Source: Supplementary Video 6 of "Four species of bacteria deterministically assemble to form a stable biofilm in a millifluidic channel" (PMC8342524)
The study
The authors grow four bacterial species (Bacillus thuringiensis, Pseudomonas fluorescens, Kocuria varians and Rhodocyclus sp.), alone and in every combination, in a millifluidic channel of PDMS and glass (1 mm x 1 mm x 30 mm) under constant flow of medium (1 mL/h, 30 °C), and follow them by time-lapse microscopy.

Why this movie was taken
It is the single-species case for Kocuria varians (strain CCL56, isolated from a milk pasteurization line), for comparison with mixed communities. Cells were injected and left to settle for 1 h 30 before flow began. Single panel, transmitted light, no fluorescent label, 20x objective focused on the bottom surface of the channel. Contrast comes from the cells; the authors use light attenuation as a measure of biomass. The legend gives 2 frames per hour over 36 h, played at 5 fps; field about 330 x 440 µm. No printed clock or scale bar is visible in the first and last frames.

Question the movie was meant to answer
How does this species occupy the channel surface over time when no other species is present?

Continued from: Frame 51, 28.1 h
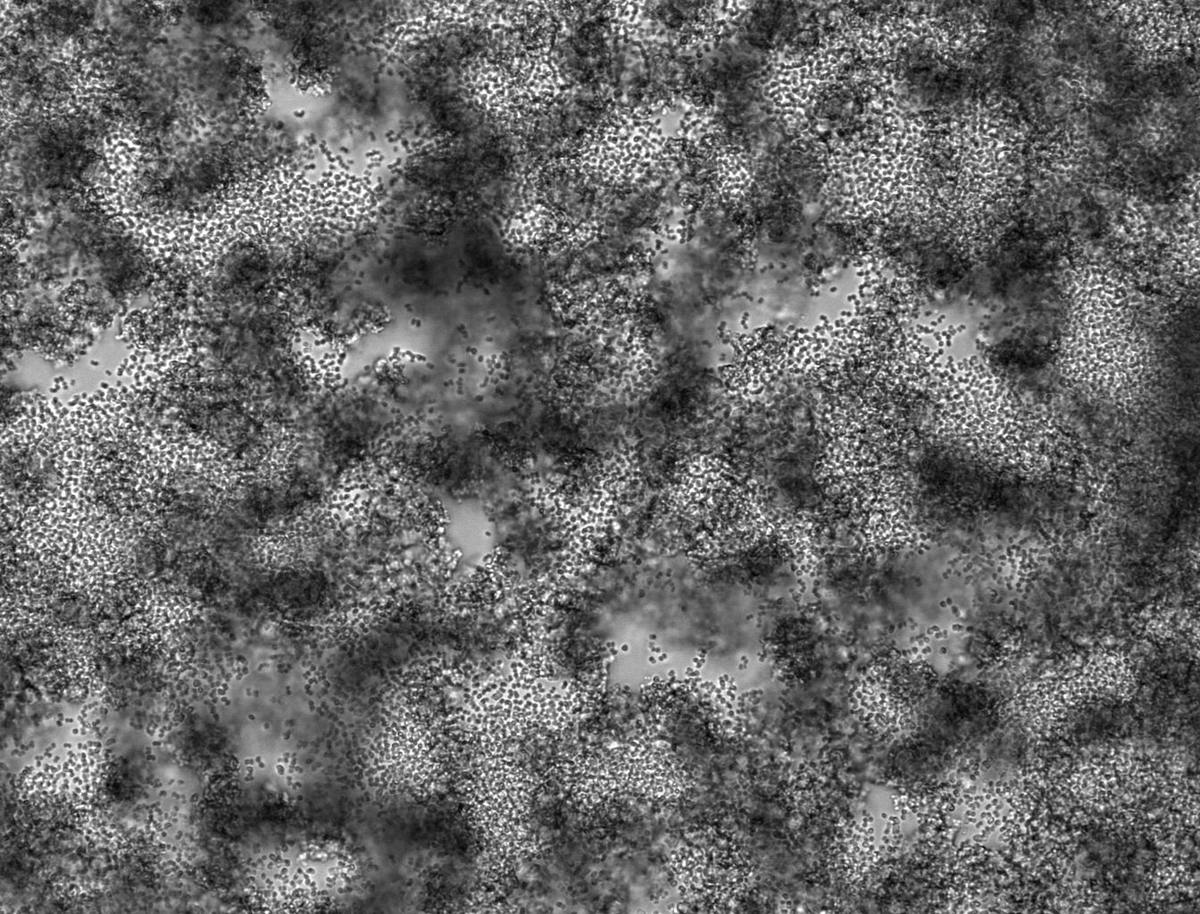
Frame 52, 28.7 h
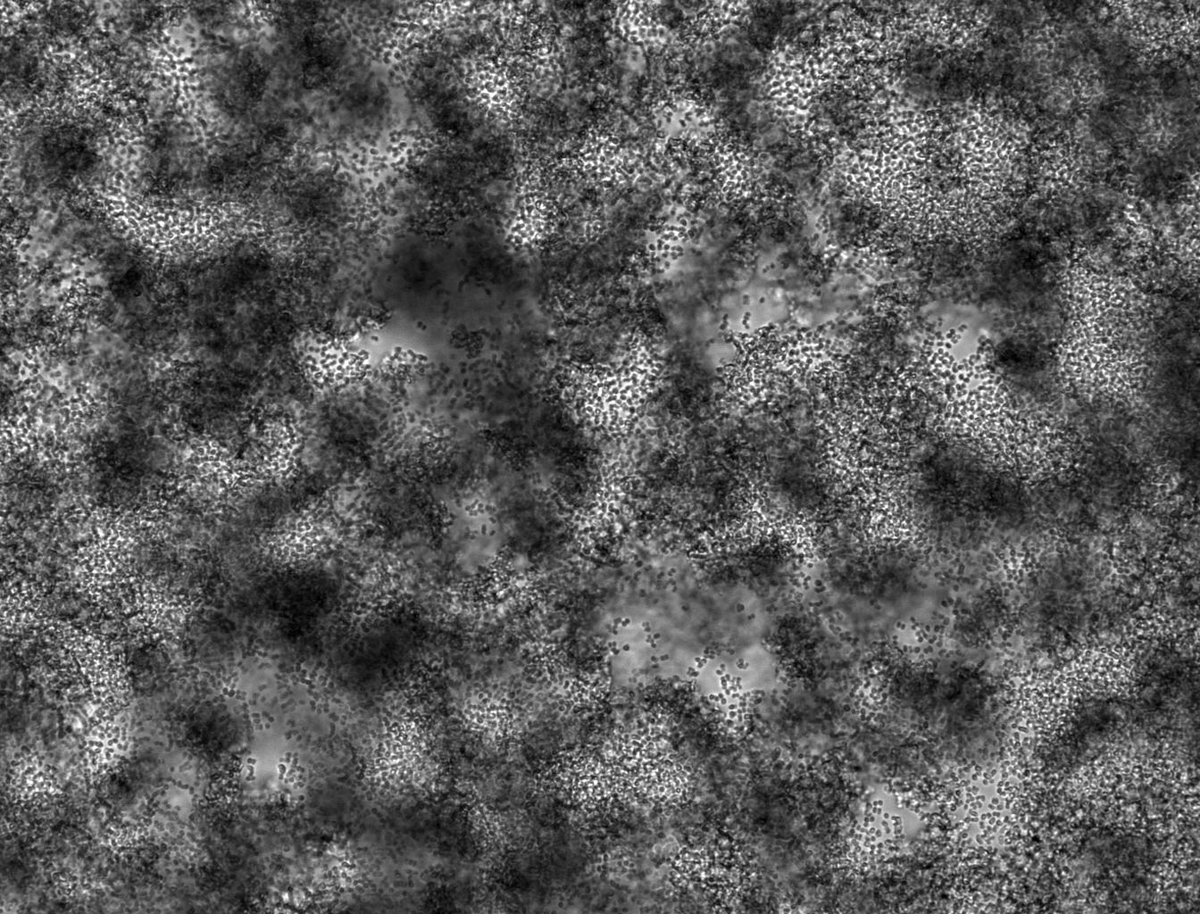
The overlying biofilm is rearranging on a large scale, mostly on one half of the field, far faster than cocci can divide. Attenuating material now covers the left-hand gap, the uppermost gap and parts of two carpets that were clearly resolved half an hour ago, while a carpet beside the central mass has become clearer. The small group at the margin of the central gap keeps its place and sharpness, and much of the right side is little changed, so a focus shift cannot explain this. Thick, weakly anchored biomass has probably collapsed, slid or arrived from upstream. Whether the covered carpets remain intact underneath is unclear.

Several doublets and small groups now sit in the enclosed patch, and a compact clump has appeared in the central gap, both too abruptly for division alone. Moving biomass probably shed them. My earlier inference from the patch's bareness therefore weakens: it was colonisable, perhaps awaiting a local supply of cells. Whether these arrivals will hold is unknown.

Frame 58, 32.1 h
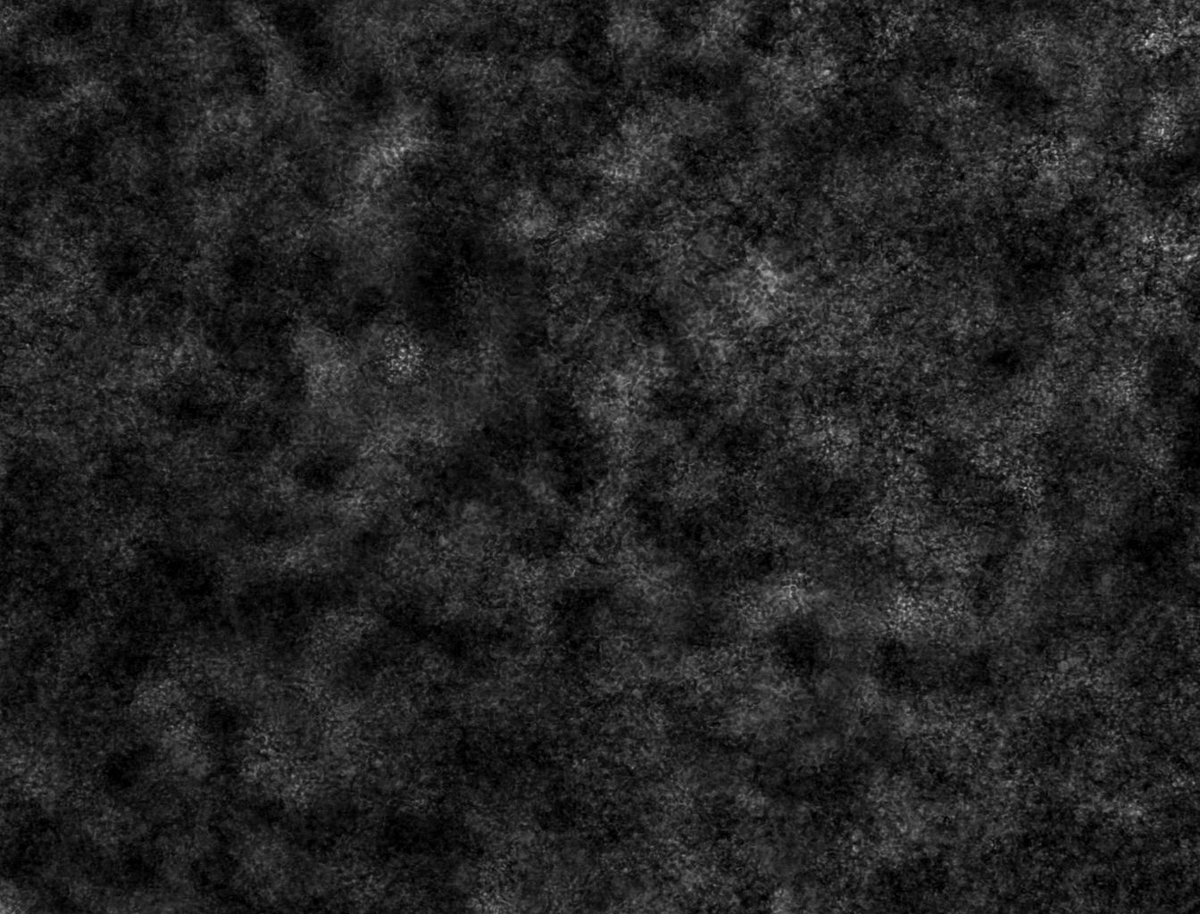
The community has shifted from colonising floor to accumulating biomass above it. The last sizeable gaps, still clear at 28.7 h, shrink by 29.2 h and are mostly lost under granular cell texture by 29.8 h. Filling mostly open floor within about an hour probably required cells or clumps shed or settling from above, as well as division. The enclosed patch shows the process: it goes from almost bare at 28.1 h to a few doublets at 28.7 h and many cells by 29.8 h, so the patch went on filling, although single cells cannot be followed.

Light then falls at every step across the whole field, from about half of its starting level at 28.7 h to a fifth at 32.1 h, with the left ahead and one carpet on the right the last to dim. The in-focus cell texture keeps the same contrast relative to its surroundings until about 31.5 h, so most of the added shade lies outside the focal plane: overhanging biofilm, suspended flocs or growth on the roof, which this view cannot separate. Lamp drift is an unlikely main cause; in this study's four-species movie the channel wall loses only about 15% of its brightness while the biofilm beside it goes dark.

Redistribution has not stopped. The pattern of thick and thin regions still changes about as much each half hour as during the rearrangement at 28.7 h, so net gain comes on top of continuing movement. Packed cocci remain faintly resolvable in places, so the floor layer persists there.

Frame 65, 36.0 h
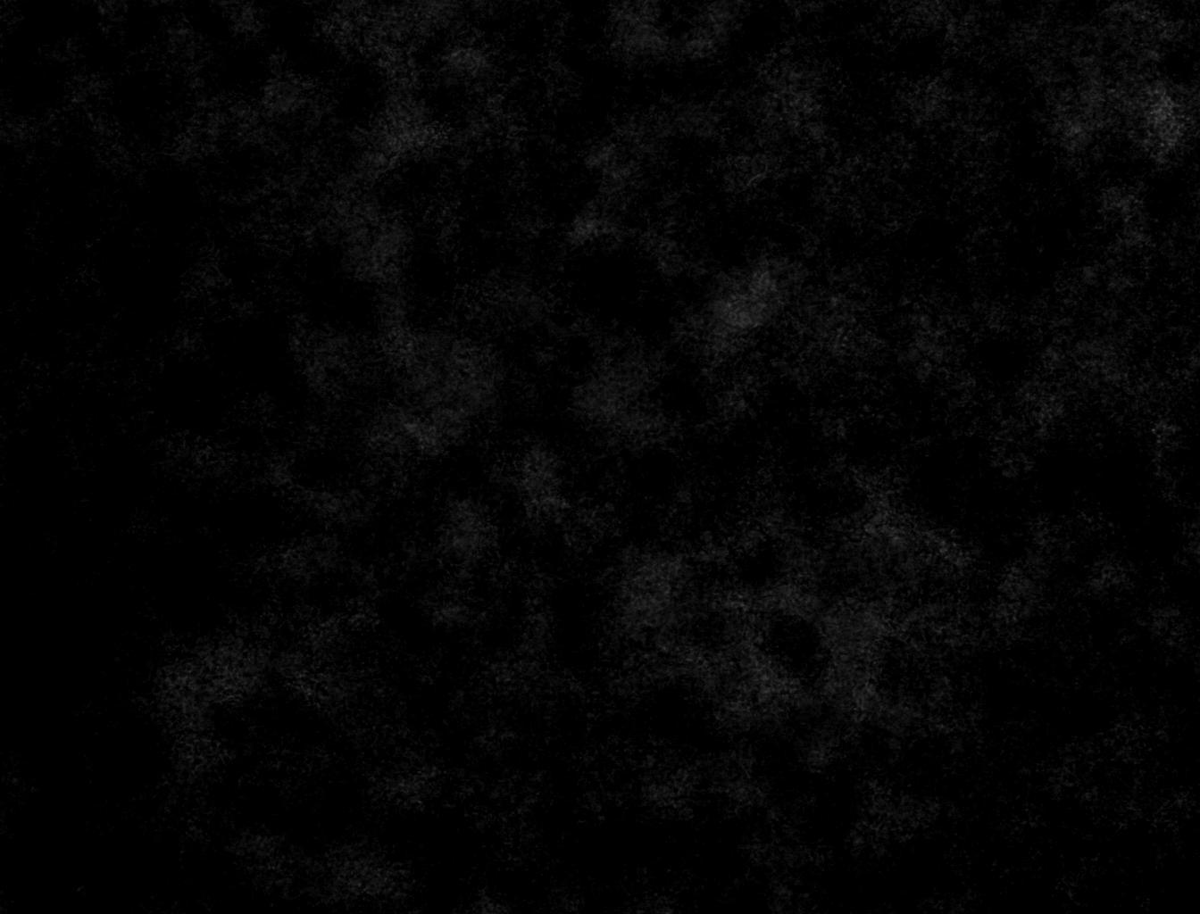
Kocuria is still adding light-attenuating biomass, with no sign that the biofilm is being lost. Transmission drops about eightfold across this interval, to 2-3% of its starting level. The loss is smallest from 33.2 to 33.8 h, about a sixth of the remaining light, and largest from 34.3 to 34.9 h, over a third, when the right side darkens most and partly catches up with the left. Growth probably combines with settling or trapping of shed clumps. Compact dense masses appear on the left at 33.2 and 33.8 h in different places, and the second is no longer distinct by 34.3 h, too brief for growth in place, so some material still drifts past.

Other structure holds. One dense spot at lower right and a thinner patch right of centre keep their places to the end, and the coarse pattern now persists better over two hours than it did around 30 h, so part of the biofilm is anchored. Individual floor cocci are no longer resolvable, so their condition is unknown; they may now face nutrient or oxygen shortage.

No plateau is reached: the last steps still remove about a quarter to a third of the remaining light, although such dim values near the camera's black level cannot be turned into a growth rate. Alone, this non-swimming species has covered essentially the whole viewed floor, then thickened above it.

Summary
Kocuria varians, a non-swimming coccus, occupies the surface by attaching, growing in place and then releasing cells locally. A few hundred scattered founders (0 h) stayed where they had settled and enlarged without a clear lag. They divided in perpendicular planes and built tetrads, then boxy, seamed packets by 14.1 h, because daughters remained joined; footprints doubled about every four hours. From about 16 to 18.6 h the packets burst into granular masses, expanded faster and joined into a network; crowded parts lifted off the floor, probably by buckling. The first re-settled doublet appeared at about 16.3 h, as packets roughened. Separate cocci multiplied sharply after about 21 h and formed carpets beside packets by 23.1 h. Groups that could be followed on open floor barely grew, so shedding probably supplied much of this increase. Overlying biomass shifted abruptly from about 25 h and kept rearranging afterwards, implying that some was weakly anchored. The last sizeable gaps were mostly lost by 29.8 h. Light transmission then fell to 2-3% of its starting level by 36 h and, in the file's remaining frames, to black without any clearing.

Times follow the frame labels. At the legend's two frames per hour they would be about a ninth earlier, which fits the authors placing cluster bursting near image 30, at 15 h.

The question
Alone, this species occupies essentially the whole viewed floor in stages: sparse attachment, steady growth as fixed packets, bursting with spread of separate cocci, gap closure, then thickening. The movie answers this clearly up to about 29 h. Bare floor falls from nearly all (0 h) to about three-quarters at 14.1 h, two-fifths at 18.6 h, a sixth at 23.1 h and a twentieth at 27.6 h. Afterwards it answers partly. Cell texture keeps its relative contrast while light more than halves, so most late shade lies outside the focal plane, but overhang, flocs and roof growth cannot be separated, viability is unseen, and final coverage is inferred. One field cannot represent the channel, and this movie alone cannot show how partner species would alter the outcome. In the parent four-species model on steel, this strain reaches far higher numbers alone than in the mixture, where B. cereus inhibits it [PMC8650569].

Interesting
First, founders became large, seamed packets, yet later separate cocci were again only about 2 µm apart in pairs. The big "cells" were probably compartments holding several cocci, so division ran ahead of visible wall splitting. The seams are clear; their timing is uncertain. Membrane, DNA and fluorescent D-amino acid labels would count hidden septa and date them.

Second, joined packets burst into separate cocci from about 16 h, yet isolated doublets hardly multiplied for two to five hours while carpets nearby filled quickly. Wall hydrolases, perhaps responding to density or nutrients, might cut sister links and create local colonists; isolates may divide slowly or lose daughters to the flow. I am fairly confident of the switch, but its trigger is a guess. Hydrolase mutants or inhibitors, conditioned medium and faster lineage tracking could test it.

Third, crowded chains rose and arched over colonisable floor, and overlying masses later moved. Growth pressure against anchored neighbours may buckle the biofilm and create weakly held overhangs that redistribute cells. Lifting is well supported, buckling moderately, since flow drag could contribute. Confocal stacks at several flow rates and founder densities would separate these.

